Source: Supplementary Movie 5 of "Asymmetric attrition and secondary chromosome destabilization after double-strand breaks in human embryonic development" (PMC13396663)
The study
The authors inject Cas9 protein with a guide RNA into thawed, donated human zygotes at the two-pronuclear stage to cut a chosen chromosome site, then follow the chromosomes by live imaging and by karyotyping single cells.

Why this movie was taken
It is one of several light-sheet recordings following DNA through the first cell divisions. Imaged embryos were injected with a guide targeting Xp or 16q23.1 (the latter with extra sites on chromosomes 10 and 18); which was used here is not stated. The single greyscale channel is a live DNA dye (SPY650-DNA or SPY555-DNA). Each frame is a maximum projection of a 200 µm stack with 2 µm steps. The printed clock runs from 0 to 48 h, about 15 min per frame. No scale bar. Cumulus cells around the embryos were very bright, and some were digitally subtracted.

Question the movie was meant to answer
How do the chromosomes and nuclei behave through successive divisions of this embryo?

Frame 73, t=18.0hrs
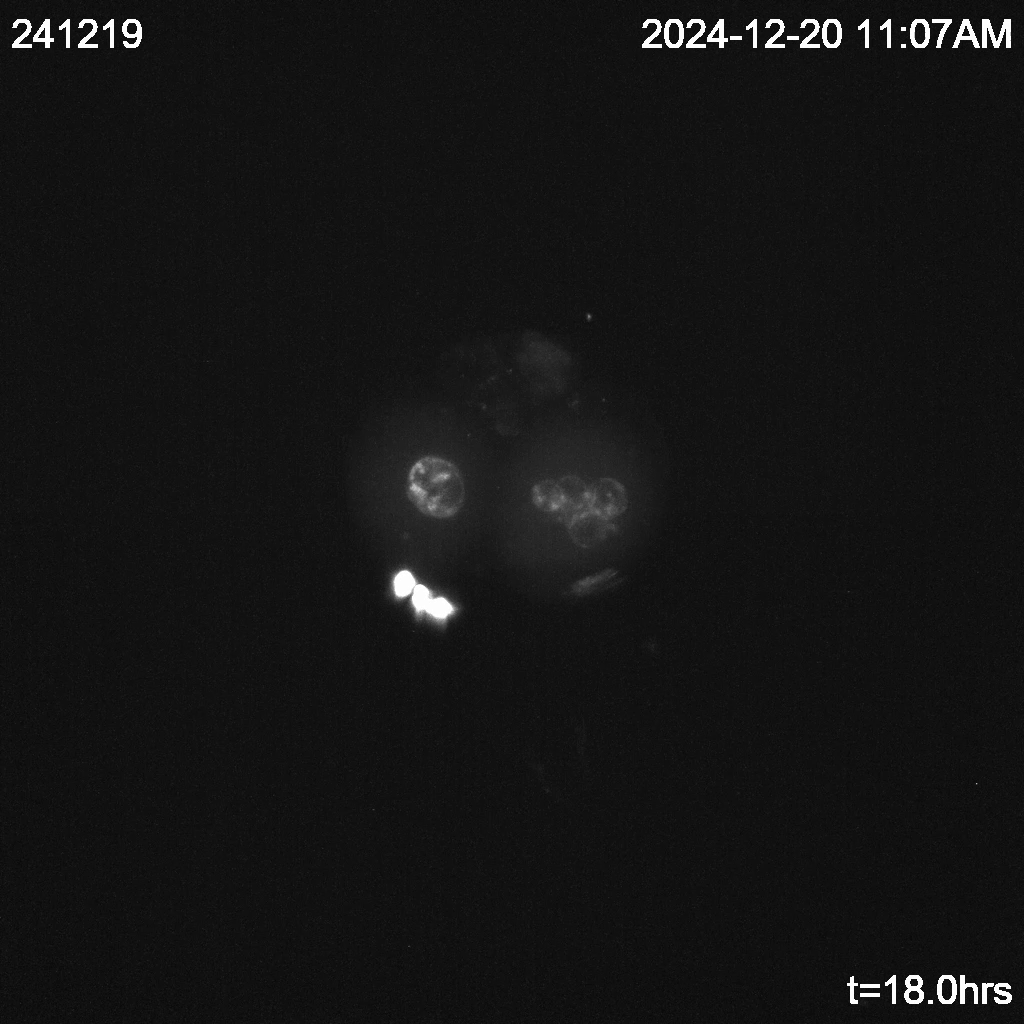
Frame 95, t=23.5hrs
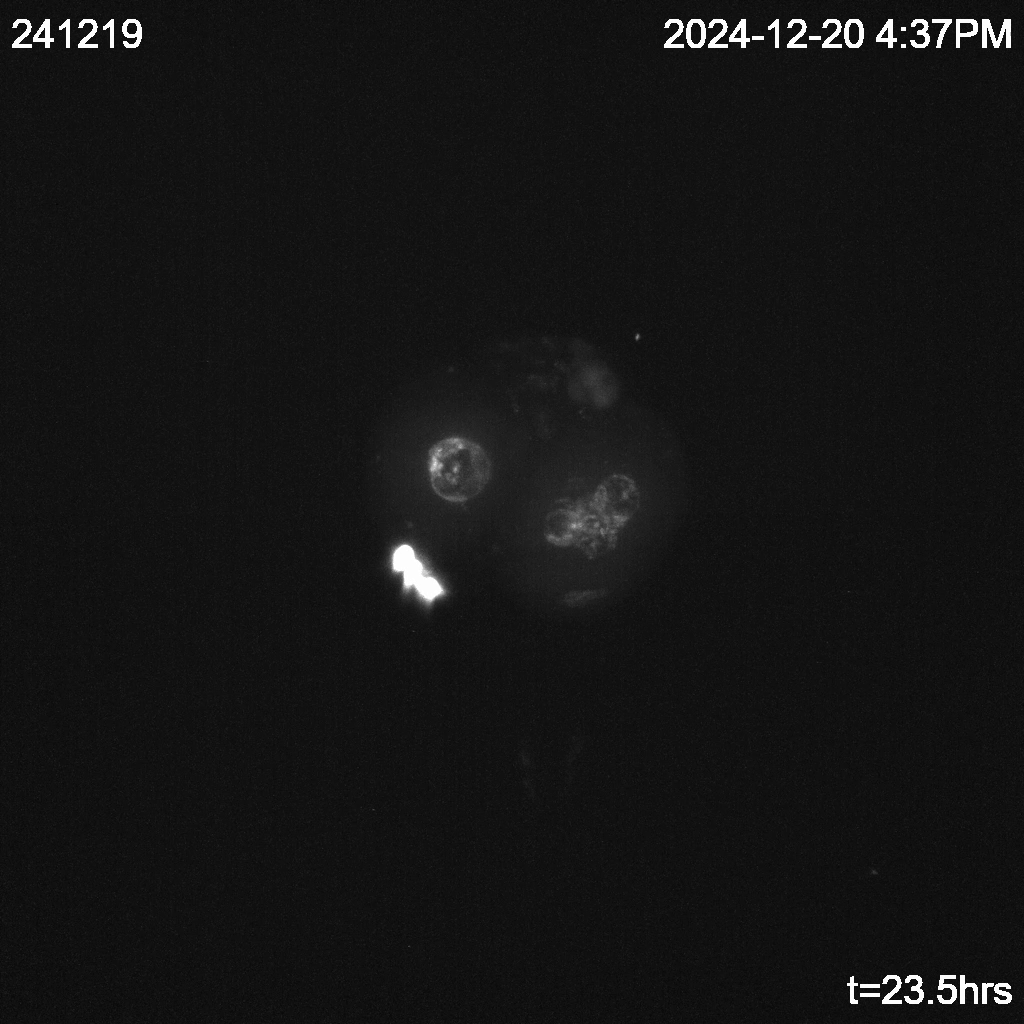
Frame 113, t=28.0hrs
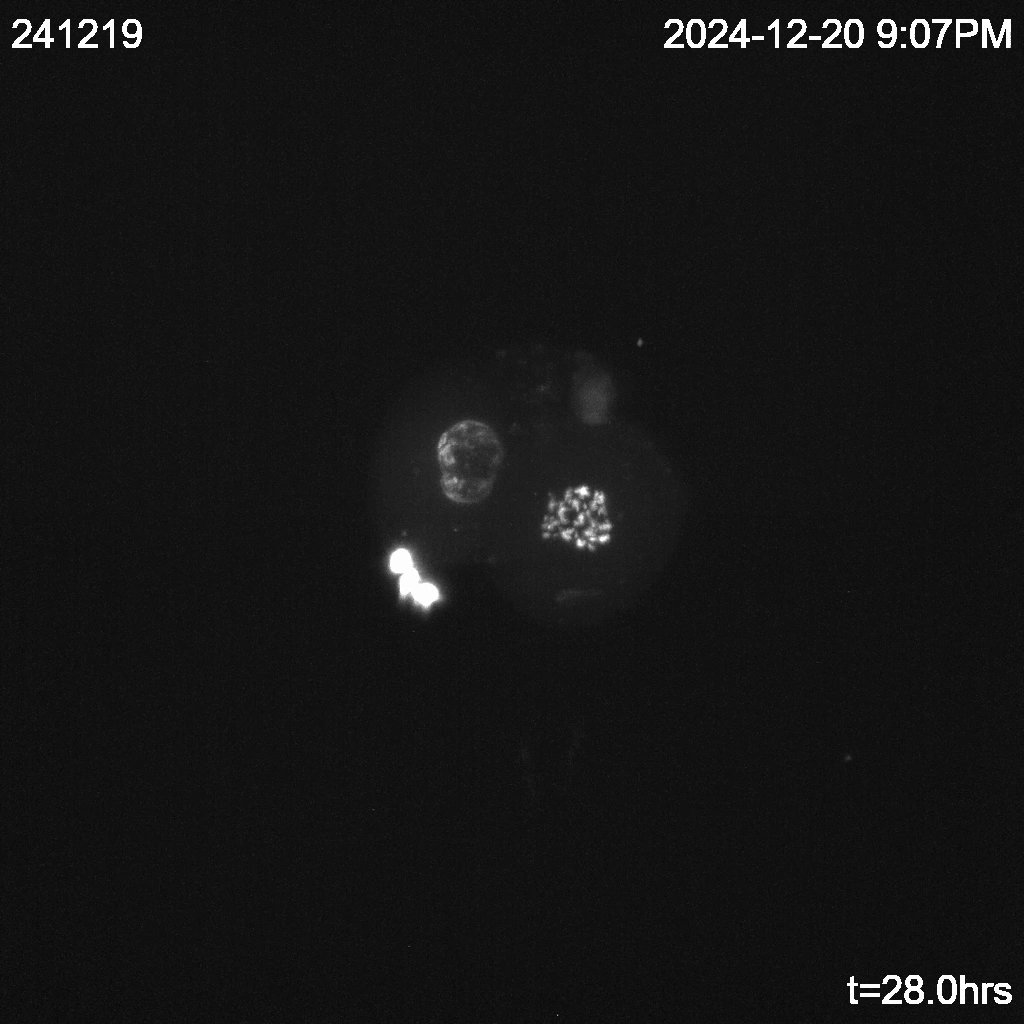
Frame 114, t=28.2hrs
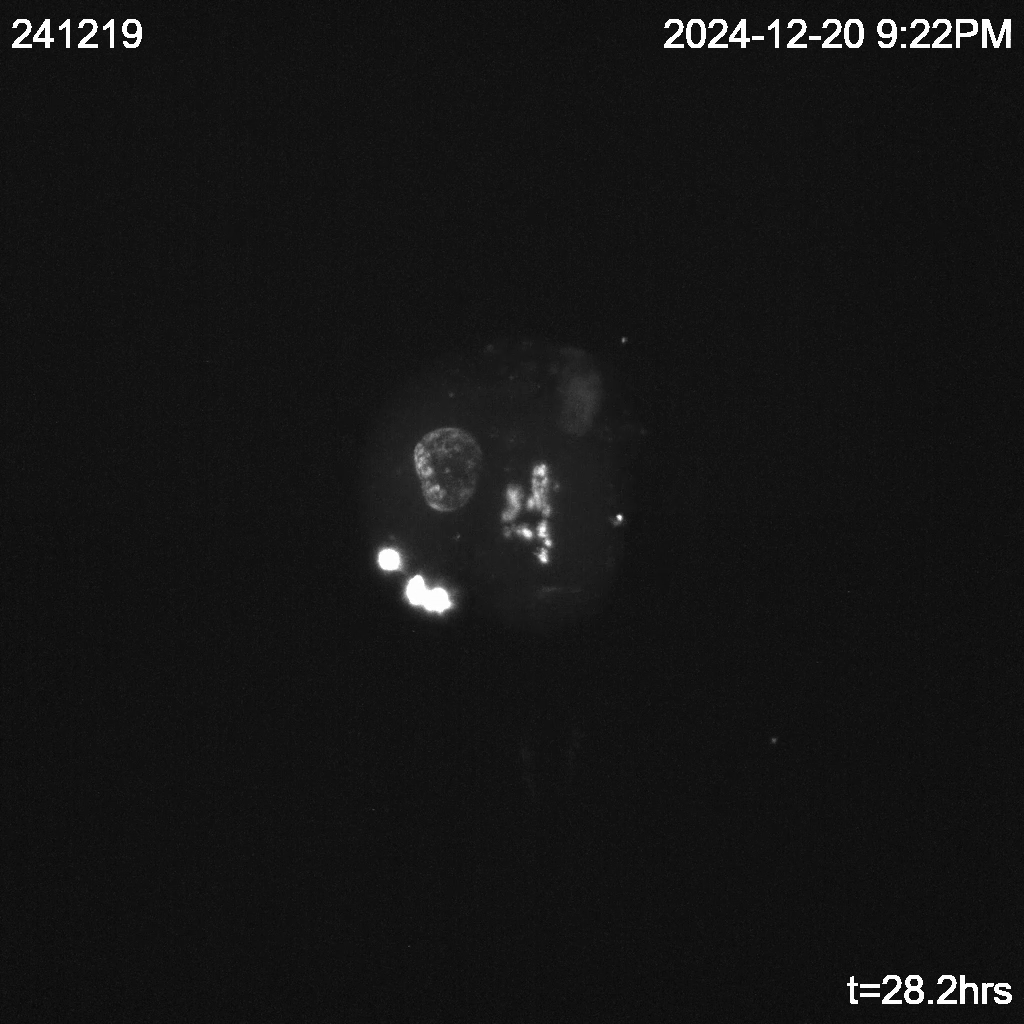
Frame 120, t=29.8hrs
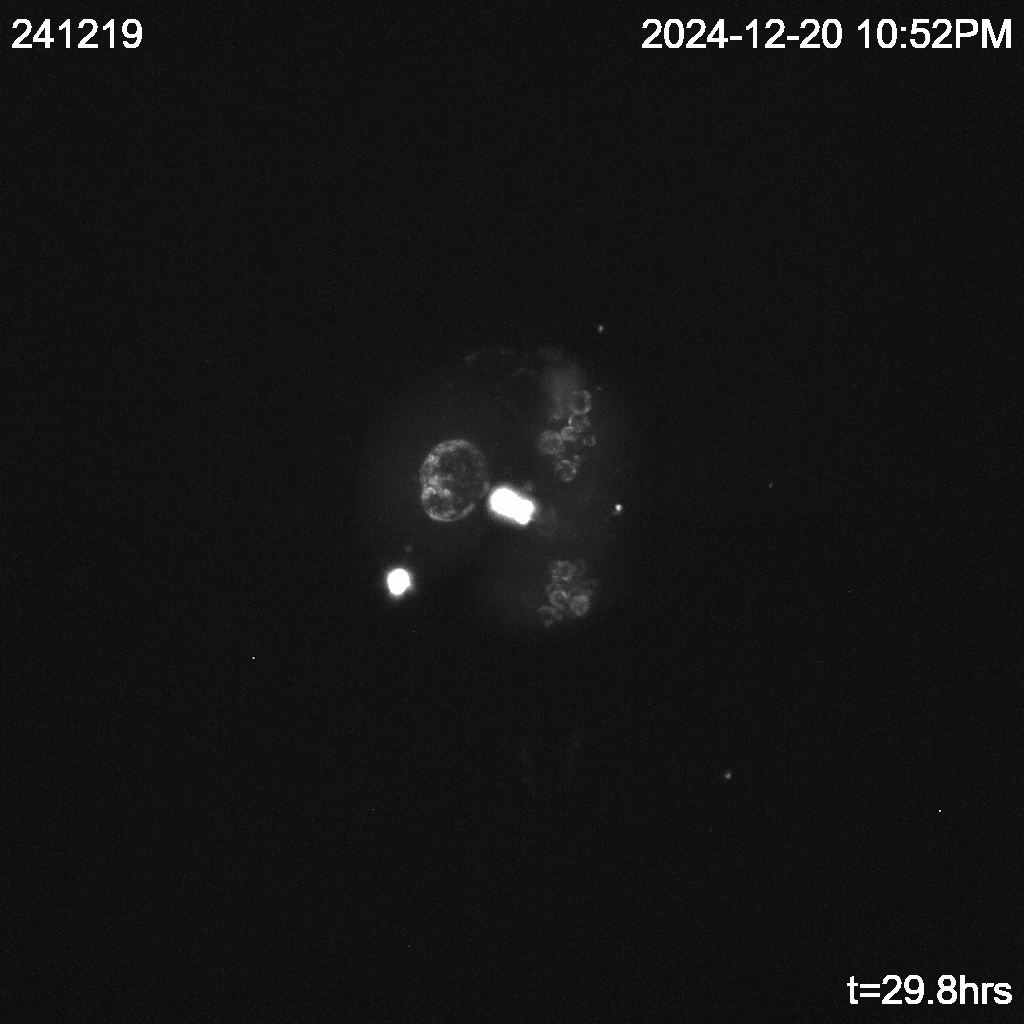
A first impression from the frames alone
Nuclear bodies in one blastomere condense hours apart. Thread-like chromatin replaces the rims of the central and lower bodies at about 22.5-23.5 h. Two flanking bodies keep rims: the upper one opens by about 25.5-26.0 h and the other keeps a domed outline to about 26.2 h. CDK1 activation is expected to act throughout a shared cytoplasm, so a stagger of about 4 h suggests that each compartment's own import, lamina or replication state sets its entry. The mononucleate sister passes from rimmed nucleus to chromosome arms in under 1 h. Premature condensation of under-replicated chromatin, or rupture of fragile envelopes, could look similar and would have different genomic consequences.

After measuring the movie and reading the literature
Nuclei in one cell condense out of step
In one cell of one two-cell human embryo, whose DNA lay in several separate nuclei, two nuclei appeared to form chromosome threads up to about two to three hours before a neighbour that still looked smooth, yet all drew together within the same 15-minute frame step.

The limits come first. This is one cell of one embryo, seen as a maximum projection with a DNA dye. The tests that would decide it, z-stacks and envelope, replication and CDK1 markers, cannot be run here. None of the five other movies gives a clear repeat.

After a disordered first division, one cell of this two-cell embryo holds its genome in a cluster of rimmed bodies and its sister has a single nucleus. Three bodies could be followed. The lower one loses its smooth rim at about 22.5-23 h and shows free chromosome ends by 24.25-24.75 h. The upper-right one is a rimmed sphere until about 24 h and open loops by 25.25 h. The left one keeps a smooth interior and domed outline to 26.25 h. By eye the lag is about two to three hours.

Measurement supports this only in part. The left body never exceeds 0.146 in texture, whereas the sister reads 0.246 one frame before its own collapse. But the interphase sister reaches 0.189, and the upper body read nearly 0.16 while still rimmed. The upper body is therefore clearly separable only from 25.5 h and the lower only at 26.25 h. The proven lead is nearer 0.75 h than four.

Between 26.25 and 26.5 h the cluster contracts in one step, area 4029 to 2720 pixels and brightness 83 to 143, laggard included. So condensation looks staggered, but the late step is shared. A three-bodied cell in the normal control, Movie 6, also collapses together, making two of two. Its texture cannot show whether its bodies were staggered beforehand. A shared late step suits common cytoplasmic control and argues against each nucleus setting its own mitotic entry.

The fast sister is a poor yardstick: one single-nucleus cell in Movie 3 shows threads for about 2.5 h.

The paper uses this movie for segregation errors after multinucleation; Supplementary Fig. 6F shows only the later stage. It reports asynchronous condensation of parental nuclei in another embryo. The nearest outside paper already shows nuclei of a multinucleate human blastomere condensing and joining one spindle; late condensation of micronuclear chromosomes is known in PtK1 cells. What remains new is one timed example.

I put real unequal condensation at about 0.6. Depth or low DNA content in the left body is the main rival, at about 0.25: that body does look dim in the last hour. Why it lagged, and whether its DNA was fully replicated, is untested.

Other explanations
(1) Depth, projection or DNA-content effect makes the left body look smooth. FOR: maximum projection; it is dim at frames 103-106; uneven thread brightness occurs inside one lobed nucleus in Movie 4. AGAINST: its rim remains resolved, and at frame 82 it was as bright as or brighter than its neighbours. About 0.25; z-stack test cannot be run.
(2) Envelope rupture or premature condensation of under-replicated chromatin in the lower body. FOR: rim lost hours before collapse, protruding threads. AGAINST: no shattered chromatin seen; ordinary prophase also loses the DNA rim. About 0.1; marker test cannot be run.
(3) Overlapping rims seen as threads: possible at 22.5-23.0 h, unlikely after 24 h given free chromosome ends; under 0.05 for the whole finding.
(4) Bodies in different blastomeres: unlikely, all visible bodies join one mass at frames 107-113; under 0.05.

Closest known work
Nearest: PMC11199590 (opened by passages). Live human embryos with a DNA dye; the chromatin of each nucleus in a multinucleated two-cell blastomere condenses and gathers in one second-mitosis spindle (Fig. 5h). Same stage and event; the passages read do not time bodies against each other, and its movie was not seen.
PMC6505630 (opened by passages): PtK1 cells; micronuclear chromosomes frequently condense late relative to the main nucleus. Same kind of lag; different cell.
PMC6721583 (opened by passages): premature condensation in asynchronous micronucleated and fused cells. Same principle; different system.
PMC13396663 (source): asynchronous parental condensation, another embryo.
PMC9643329 (opened by passages): first-mitosis errors, no staggered condensation in the passages read.
PMC13434721 (abstract only): condensation raises envelope tension needed for cyclin B1 entry; possible mechanism.
Left as new: one timed example, in a human two-cell blastomere, of nuclei that differ in visible condensation yet collapse in the same frame step.

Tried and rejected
Rejected: a four-hour stagger in the final mitotic step (joint collapse); overlap-only threads after 24 h; frozen frames in the main movie (none); the sister's under 1 h as the normal tempo (Movie 3, one mononucleate cell, about 2.5 h of threads, frames 94-109).
Withdrawn from my first draft: that texture proves onset at 23.5-24.25 h (the interphase sister reaches the same values); that Movie 6 shows no stagger (its texture is ambiguous); that Movie 4 shows several hours of threads (only about 2.3 h, frames 100-114, precede the repeated frames found).
Not run, no calls left: blinded scoring, matched ROI sizes, further multi-bodied cells at later divisions.

